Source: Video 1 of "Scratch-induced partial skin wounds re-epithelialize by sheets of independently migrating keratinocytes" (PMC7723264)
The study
The authors make superficial scratch wounds with a 26G needle in the hairless back skin of living mice and use intravital microscopy under isoflurane anaesthesia to study how the epidermis is repaired. The scratches disrupt the epidermis and basement membrane locally and are about 50-200 µm wide.

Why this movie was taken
It follows keratinocytes in two epidermal layers of R26-mTmG; R26-ACTB-CreERT2 mice over a long period after wounding. Cells express membrane tdTomato (magenta); low-dose tamoxifen, given 48 h before imaging, makes scattered random cells switch to membrane GFP (green) so that individuals can be followed. Left panel: suprabasal layer; right panel: basal layer (both labelled). Images are from drift-corrected 3D tile scans (5 µm z-steps), every 30 min; the printed clock runs from 00:45 to 40:15 h after wounding. Scale bar 100 µm. The scratch itself is not labelled in the frames; it is presumably the dark horizontal band.

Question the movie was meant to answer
How do cells in each of the two layers behave after a scratch wound, and when?

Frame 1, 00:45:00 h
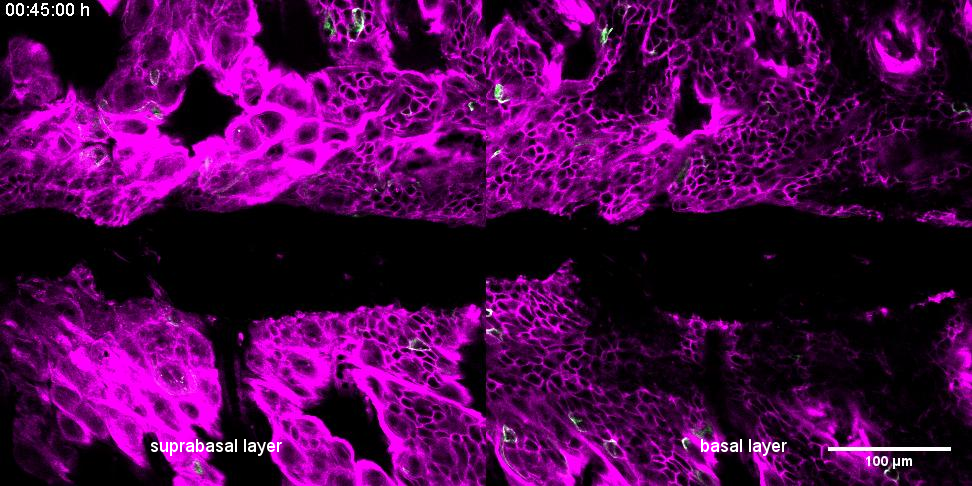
The epidermis of the mouse back is a layered barrier that constantly renews itself. Basal keratinocytes sit on the basement membrane, divide, and send daughters upward, where they enlarge and flatten as they differentiate before being shed. Membrane tdTomato shows this organisation: the basal sheet is a mosaic of small, tightly packed polygons, whereas many suprabasal cells are several times wider, with small outlines mixed in where the uneven skin brings deeper cells into the same optical plane. The smaller dark holes away from the scratch are probably skin folds or hair follicle openings rather than injuries.

At 45 minutes the barrier is open and re-epithelialisation has not visibly begun. A cell-free gap roughly 80 µm wide cuts through both layers, holding only faint membrane scraps, probably debris from torn cells. Most basal cells near the margin remain compact and polygonal, with no consistent stretching toward the gap; the few drawn-out outlines at the edge could reflect needle damage or tissue tension.

Other wound studies describe a lag before keratinocytes loosen their attachments and migrate. The sparse cells that have recombined to membrane GFP will let individuals be tracked, testing whether basal cells, suprabasal cells or both move in, and when.

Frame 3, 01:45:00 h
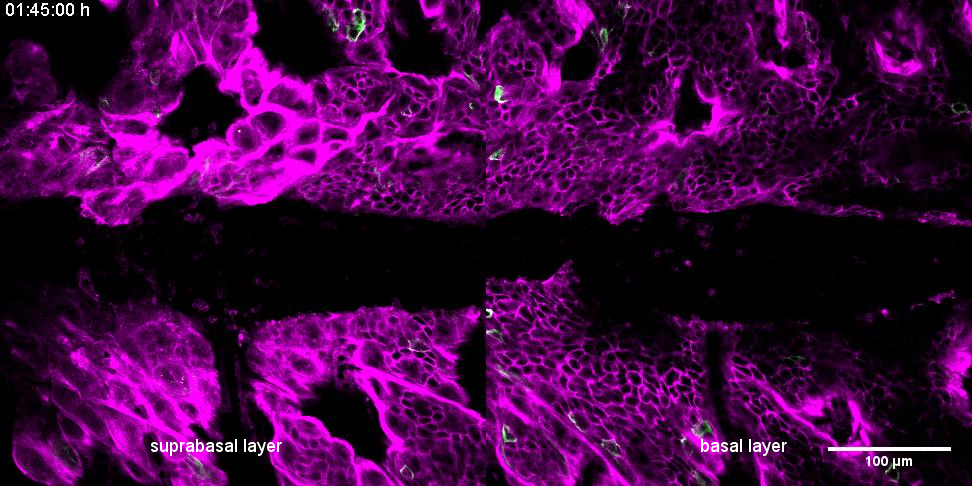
The keratinocytes are still in the lag phase, while the wound bed itself is changing. Small, rounded tdTomato-outlined bodies, roughly 5-10 µm across, have appeared in the gap. There were only a few faint ones at first, and they are clearly more numerous by 1:45 in both optical planes. Because mTmG labels nearly every cell type, these are probably early-arriving leukocytes. Neutrophils fit the size, and in other skin wounds they arrive within hours, drawn by signals from damaged cells. Rounded keratinocytes or membrane fragments shed from the margin remain possible, since nothing here marks immune identity.

Neither epidermal layer has measurably advanced. The basal margin keeps its jagged corner and its distance from the opposite edge, cells behind it remain mostly polygonal, and recognisable GFP cells hold their places. The clearer basal mosaic below the scratch probably reflects a slight change in imaging depth, not new cells. The keratinocytes may already be remodelling their adhesions and cytoskeleton, but membrane labels cannot show that.

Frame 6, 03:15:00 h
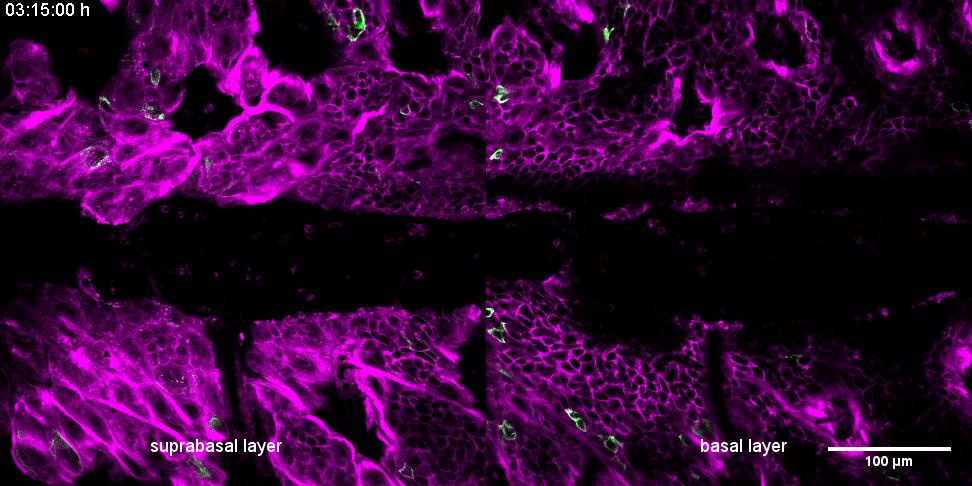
Neither epidermal layer has begun to close the wound by 3:15, so the keratinocyte lag continues. The opposing margins keep their spacing, basal cells beside the gap are still mostly compact rather than stretched toward it, and recognisable GFP cells stay near their earlier neighbours. A small point on the lower suprabasal margin comes and goes without gaining ground, so it is not evidence of migration.

The basal cells that seem to vanish behind the upper margin have probably left the optical plane, because membrane remains along the original edge. Slight tilting or swelling of the skin could do this, and could also explain the small polygonal cells that briefly show in the suprabasal view.

The wound bed is the more active compartment. Its small rounded bodies persist and are arranged differently from one time point to the next, which fits motile leukocytes better than fixed debris, although half-hourly sampling cannot follow individuals or exclude drifting fragments.

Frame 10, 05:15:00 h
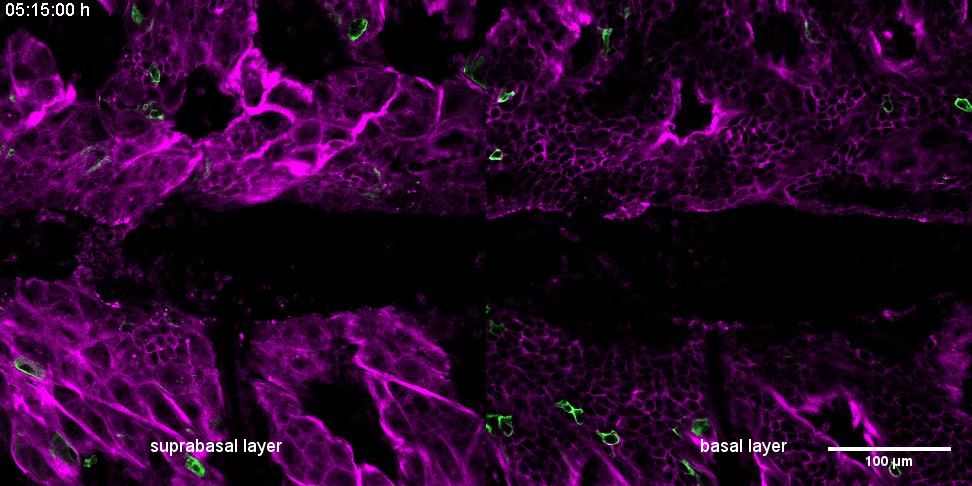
The wound bed stays crowded with small cells while both margins hold, but basal cells behind the lower margin have probably begun to move. Between 3:15 and 5:15, three GFP basal cells there shift about 5-8 µm toward the scratch, whereas suprabasal cells keep their positions. The movement is small and the plane also changes depth, so this is a tentative end to the basal lag.

Small rounded bodies remain numerous, and at 4:15 a small GFP profile appears briefly among them. By 5:15 a packed cluster of outlines, each roughly 10 µm or less, spans the narrowest part of the gap in the suprabasal view. It is probably leukocytes gathering in exudate, because the flanking keratinocytes have not stretched or moved enough to supply such a bridge within half an hour. However, larger differentiated cells replace small polygons elsewhere in that plane, so the cluster may have been just out of focus before. Loosened keratinocytes remain possible too.

Basal cells behind the upper margin are visible again, supporting the earlier reading that they had only left focus.

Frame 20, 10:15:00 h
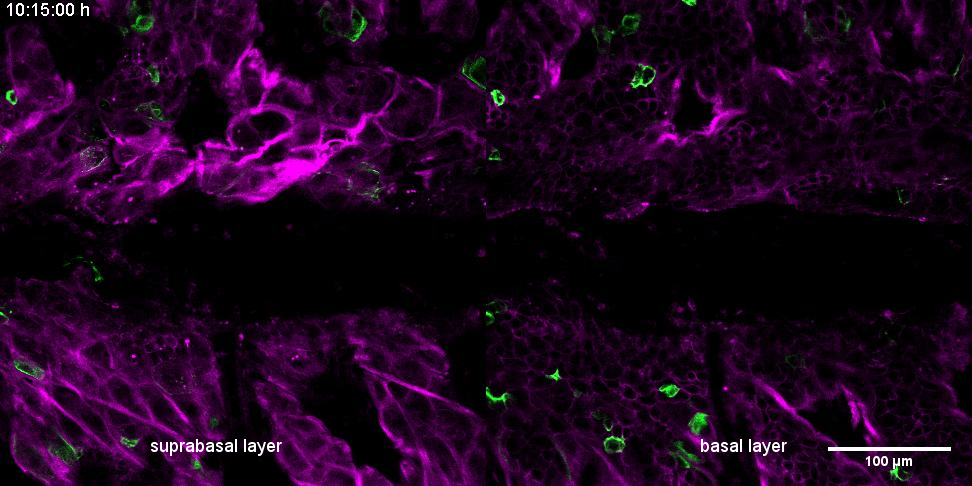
The basal layer is moving under a suprabasal layer that stays still, although the scratch is open at 10:15. Five GFP basal cells below the scratch advance toward it by about 10-20 µm between 5:15 and 10:15, roughly 2-4 µm/h, and one above it approaches by about 15 µm. Suprabasal GFP keratinocytes and margins shift by no more than a micrometre or two, so field drift does not explain this. Part of the lower basal edge also gains about 10-15 µm in a recess behind the suprabasal edge, though depth may contribute. The cells keep compact outlines, so they probably travel as a cohesive sheet that loosens its matrix attachments without coming apart.

The cluster across the narrow part of the gap thins within about an hour, leaving scattered bodies and faint membrane, so it was not a lasting epithelial bridge. A compact GFP cell is there at 8:15, is drawn out at 8:45, compact again at 9:15 and thin with long processes by 10:15. If it is one cell, these changes fit a crawling leukocyte. The ACTB-driven Cre can recombine immune cells too, so GFP alone does not mean keratinocyte.

Basal tdTomato outlines fade through bleaching or depth, while GFP brightens, probably from accumulation after tamoxifen.

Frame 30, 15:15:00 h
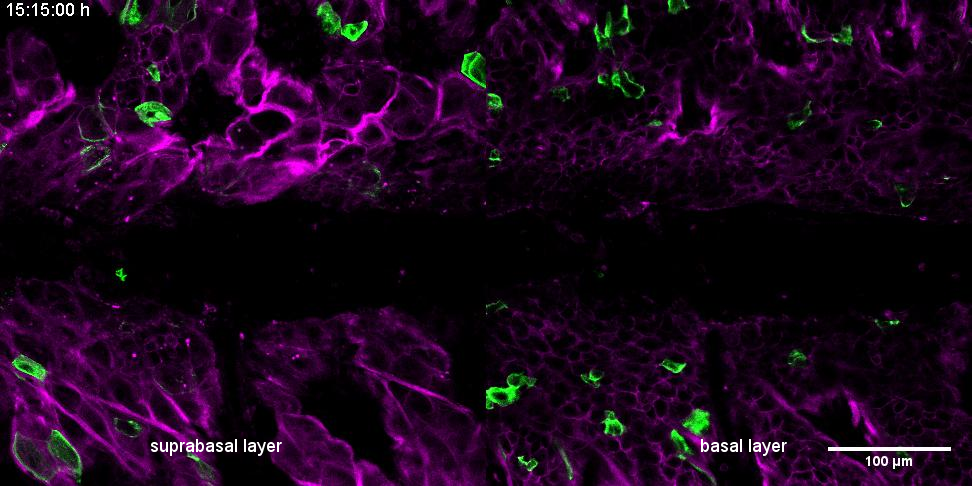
The basal cells keep advancing toward the scratch while the suprabasal layer above them stays fixed. Between 10:15 and 15:15, GFP basal cells below the wound move about 5-20 µm nearer, and cells above it drift toward it as well. The recessed part of the lower basal edge gains a further 5-10 µm and now lies roughly under the suprabasal edge. Neither layer has yet crossed the gap, so the movement so far comes from cells behind the front. Suprabasal GFP keratinocytes stay among the same neighbours as they brighten, which fits GFP accumulation.

The wound bed is quieter. Small tdTomato bodies are still scattered there to about 13:45 but fewer by 15:15; leukocytes may have moved deeper, died or been cleared, or the exudate may have left focus. GFP fragments come and go to about 12:15, then a small compact cell appears at 15:15. Such visits suit a motile immune cell, but they need not be the same individual.

Some basal GFP cells also change outline or seem to become pairs, through division, shape change, new labelling or depth. Basal tdTomato outlines are clearer again, making focus a better explanation than bleaching for their earlier fading.

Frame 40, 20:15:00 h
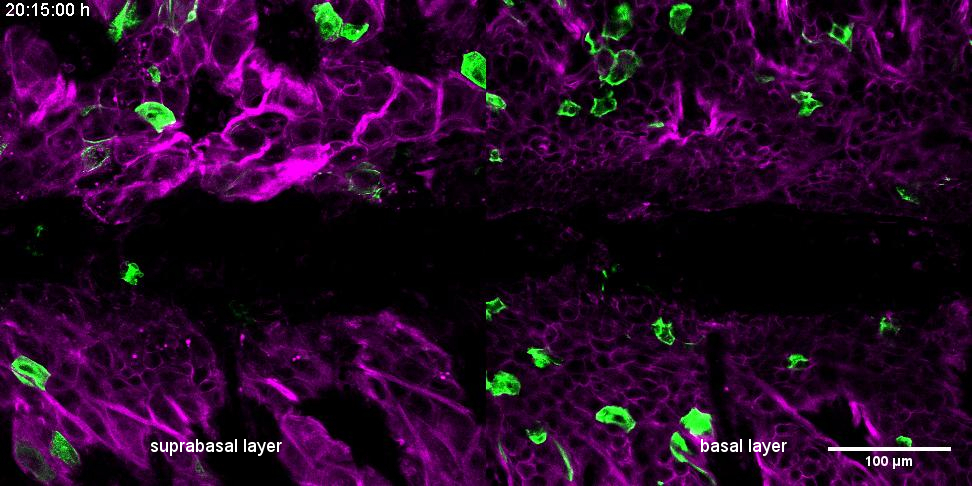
The basal migration continues and its front is starting to move in places. On the lower side, two GFP basal cells near the edge shift about 10-15 µm toward the wound within a few hours, and another parts from its close GFP neighbour and ends nearer the margin. Cells farther back gain about 5-10 µm, and one above the scratch approaches by about 13 µm. The lower basal edge advances roughly 15 µm beside its jagged corner but stays put farther along, so the front is uneven. Suprabasal GFP keratinocytes and several GFP cells that seem to dip into the basal plane do not move, which rules out drift of the whole field. Half-hourly sampling leaves some identities uncertain.

A ragged GFP cell in the wound at suprabasal depth moves about 10 µm away from the lower margin between 18:45 and 20:15 while reshaping its outline. This steady outward course fits a leading keratinocyte at least as well as a leukocyte.

Small tdTomato bodies are seen again in the basal plane of the wound bed, so the earlier quiet was only partial or reflected depth.

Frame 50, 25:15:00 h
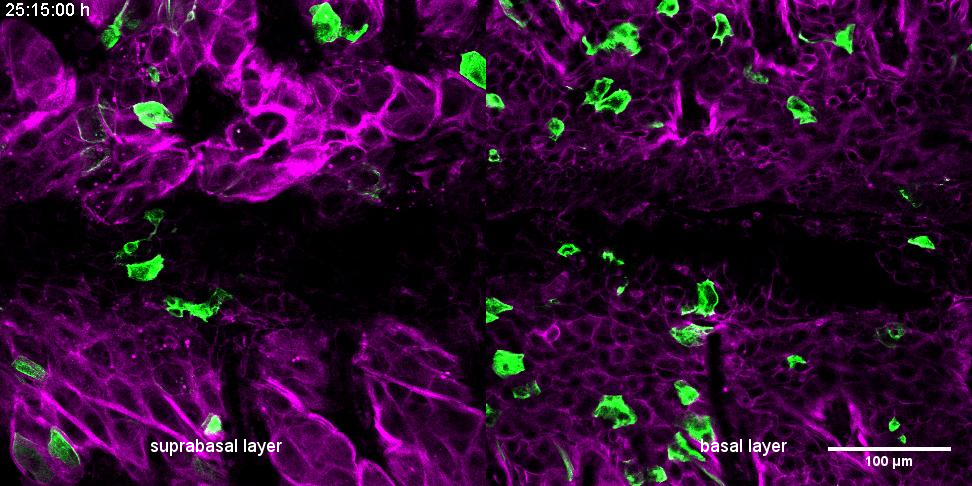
The basal keratinocytes are now re-epithelialising the scratch. Between about 22:45 and 24:15, GFP cells at the lower margin stretch into a chain reaching the former gap. By 25:15 faint tdTomato outlines lie up to roughly 25 µm beyond the old edge, and more cover its far right end. The chain has broken up by then, so these cells are probably moving, changing neighbours or leaving focus between samples, and I cannot track each one. GFP cells behind the lower margin move about 5-25 µm in five hours, the nearest ones most. These followers were moving hours before the front crossed, so they are not simply towed by leaders that left first. Above the scratch one GFP cell advances about 15 µm, but the upper basal edge gains less ground, so closure looks uneven.

Established suprabasal GFP keratinocytes remain in place. Fine outlines also appear in the lower part of the gap at suprabasal depth, where the ragged GFP cell keeps crossing steadily, about 30 µm in seven hours. It is therefore probably a migrating keratinocyte rising over exudate, and some earlier GFP visitors may have been too; position alone does not make them suprabasal.

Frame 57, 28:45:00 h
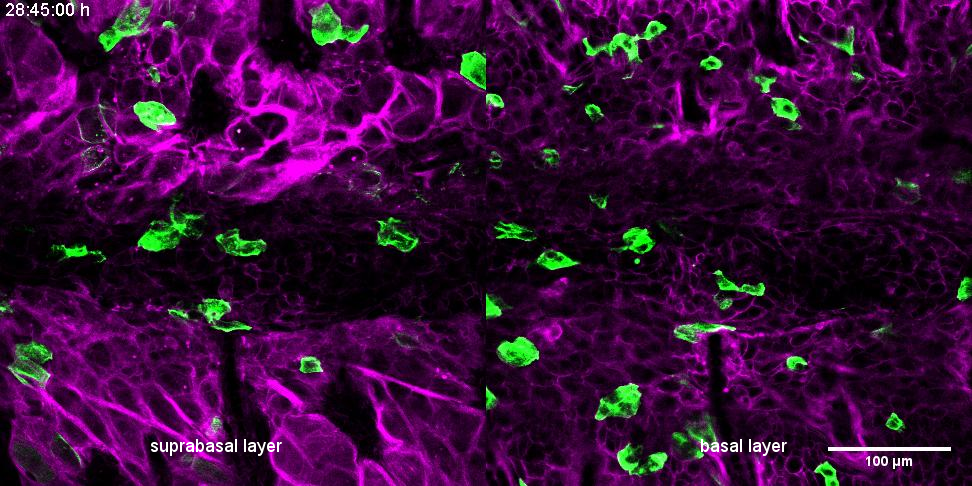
The keratinocytes have now covered most of the scratch. Fine tdTomato outlines spread mainly from the lower basal side, and the dark pocket shrinks to a remnant near the far end by 27:45, then holds a faint cell mosaic at 28:45. The flanking suprabasal edges have not come together, so migration explains this better than contraction, and a few hours is too short for division to supply the cover.

One GFP basal cell advances about 30 µm in three hours, slowing by 28:15, while lower cells farther back move about 10 µm. Above the scratch one GFP basal cell comes about 20 µm nearer, so both sides are feeding the cover. Leading cells are probably crawling, and their slowing may reflect crowding as the space fills; the followers were already moving on their own schedule.

In the suprabasal plane, small outlines and GFP cells also fill the gap while established suprabasal GFP cells stay put. The new cover was therefore probably supplied largely by basal cells, although suprabasal cells right at the edge could contribute. This continuous mosaic makes keratinocytes likelier than leukocytes for most of the irregular GFP cells here.

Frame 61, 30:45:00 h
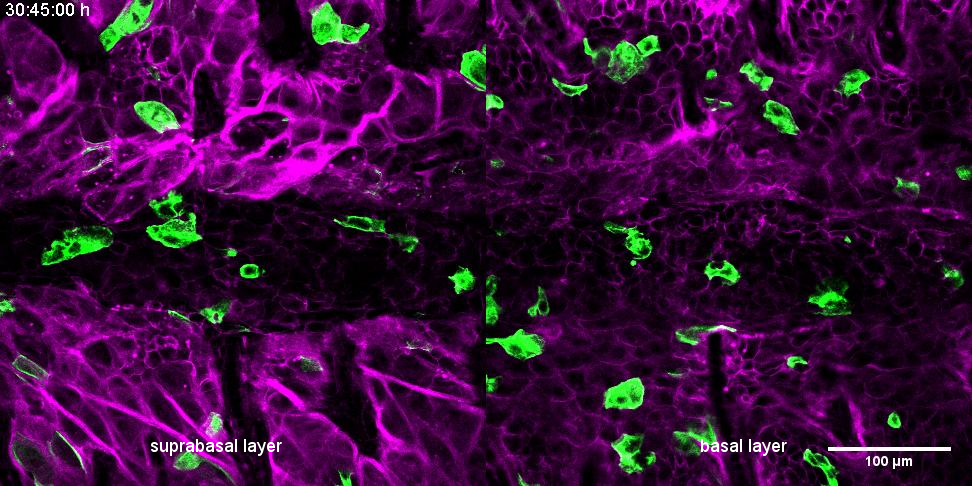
The new epidermal cover looks continuous, but the basal sheet behind it is still moving in. In the basal plane, tdTomato outlines now form a clearer cell mosaic across most of the former gap, including the last dark area. Some of the gain may be focus, but the mosaic supports near-complete covering. GFP basal cells below the wound still advance about 5-10 µm in two hours, no slower than before, so the fast front has run out of free space while its followers keep coming.

Within the cover at suprabasal depth, one GFP cell broadens to about 50-60 µm long, probably flattening over the wound, though more of it may have entered focus. Nearby, an elongated GFP profile narrows in its middle at 29:15 and becomes two compact bodies by 29:45, one reduced to a speck at 30:45. Division is possible, but no rounded mitotic cell is seen beforehand; two touching cells parting, or a tilted cell slipping out of plane, would look similar.

The original suprabasal margins remain about 80 µm apart and their GFP keratinocytes stay put, again favouring supply by basal cells over contraction.

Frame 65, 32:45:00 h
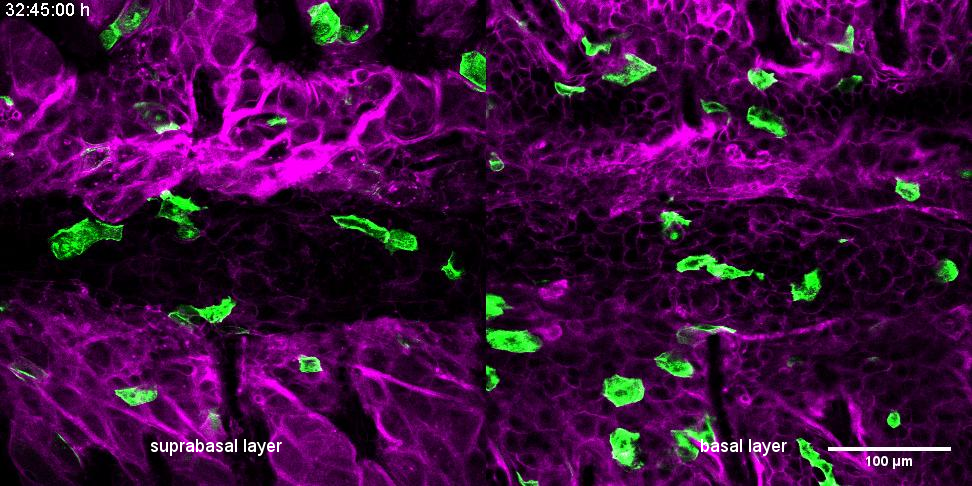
The epidermal cover is settling into a packed sheet while basal cells behind it keep creeping in. In the basal plane, tdTomato outlines now form rounded polygons across the former gap. Basal GFP cells behind the lower margin still advance about 3-7 µm in two hours, and one above the scratch moves faster, about 14 µm between 30:15 and 32:15. Loss of the free edge has therefore not stopped them; the sheet is probably still pushing or pulling toward the wound and crowding the new cover. The original suprabasal margins remain apart.

Within the cover, one basal GFP cell becomes ragged, elongates by 31:45 and appears by 32:15 as two joined bodies, each with a dark, nucleus-like centre, spanning about 60-70 µm by 32:45. This could be division, which would help thicken the cover, but no rounded mitotic stage is seen and a neighbour may have entered the plane. A nearby GFP cell breaks into specks, then a ragged cell lies there again, more consistent with cells moving through the plane than with death.

The suprabasal GFP keratinocyte above the scratch that nearly disappears at 32:45 probably left focus, because others appear below simultaneously.

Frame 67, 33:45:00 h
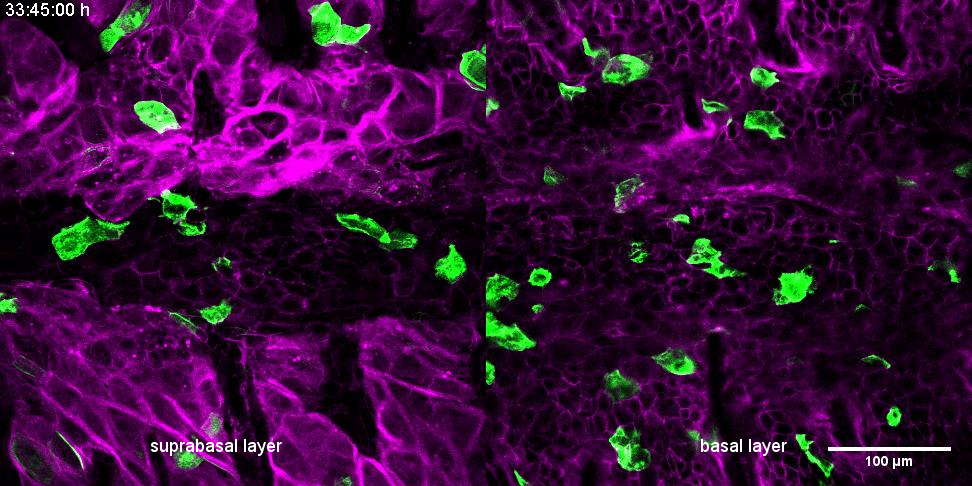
The epidermal cover stays closed, while cells inside it still change shape and the basal sheet behind it still creeps inward. Basal GFP cells behind the lower margin gain about 3-4 µm in this hour, the same slow pace as before, so directed movement has not stopped with closure. Small tdTomato polygons still span the former gap in both planes, while the suprabasal margins remain apart.

The joined GFP pair in the basal cover shortens from about 65 to 45 µm and gains a lobe on one side by 33:45. It is probably repacking among its neighbours, perhaps as more cells press in; with no clean separation into two cells, division is neither confirmed nor excluded. Another GFP cell nearby broadens and carries short protrusions, so cells probably keep adjusting their contacts after closure. The GFP specks beside the pair at 33:15 become a small ragged profile by 33:45, which could be a cell edge crossing the plane or a fragmenting cell.

The suprabasal GFP keratinocyte above the scratch is bright again in its old place, confirming that it had only left focus.

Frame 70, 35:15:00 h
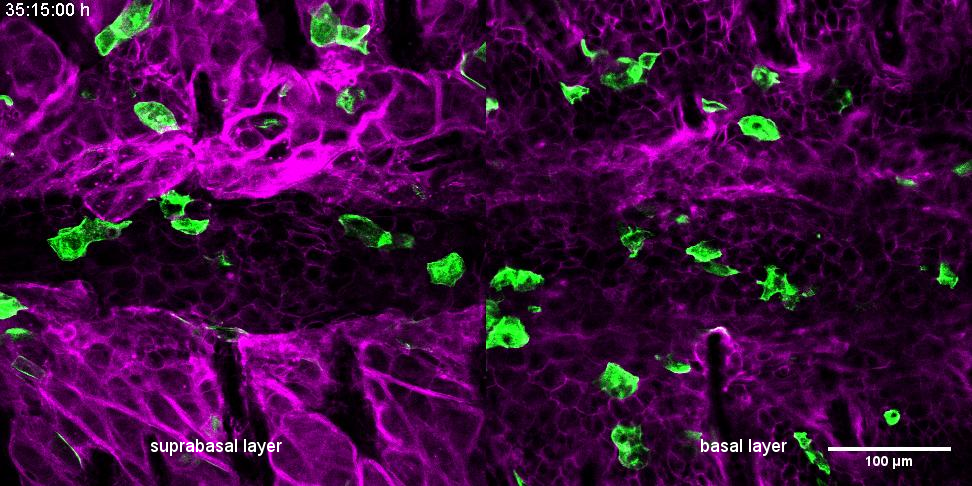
The closed epidermal cover is maturing by local repacking while the basal sheet behind it keeps edging inward. Basal GFP cells behind the lower margin gain no more than about 5 µm in this interval, but since 30:45 several have come 10-12 µm closer, about 2-3 µm/h. The original suprabasal margins stay apart. At suprabasal depth the cover's tdTomato polygons are clearer, and one GFP cell there loses its ragged projections to become a compact polygon by 35:15, probably as it gains contacts on all sides.

Basal cells in the cover remain restless. One GFP cell slips about 10-15 µm along the wound, not across it, by 34:45, then looks deeply lobed by 35:15, as if squeezing between neighbours. The joined GFP pair now shows two profiles, one compact and one fading spindle, almost parted. This supports two cells, but daughters and adjoining neighbours would look alike; the dimmer one may be leaving the plane.

The small GFP profile beside them breaks into specks and re-forms as one ragged cell, which favours crossing of the focal plane over the fragmentation I had left open.

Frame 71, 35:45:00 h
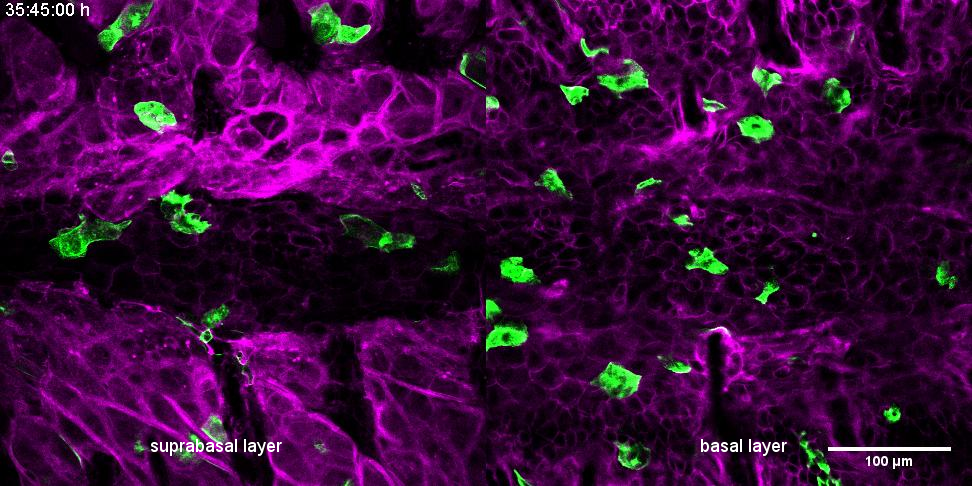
The epidermal cover stays closed, and most of this half hour's change looks like the skin shifting in depth rather than cells moving. In both planes GFP profiles come and go together. Two appear near the upper basal margin while others along that margin disappear, and several thin ones emerge at and below the lower suprabasal margin. Small basal tdTomato polygons also become clearer across and above the former gap. Migration or new labelling would not plausibly do all this at once.

The compact GFP polygon at suprabasal depth shrinks to a faint wedge, probably because only its edge remains in the plane. That weakens my reading that it had become compact by gaining contacts; a different slice through it could look the same. The joined basal GFP pair is now one small, waisted profile, so division remains unresolved.

Some repacking probably continues, as a broad basal GFP cell in the cover shortens from about 45 to 30 µm, though depth could contribute. GFP cells behind the lower margin barely move, but at 2-3 µm/h half an hour is too short to tell whether the inward creep has ended.

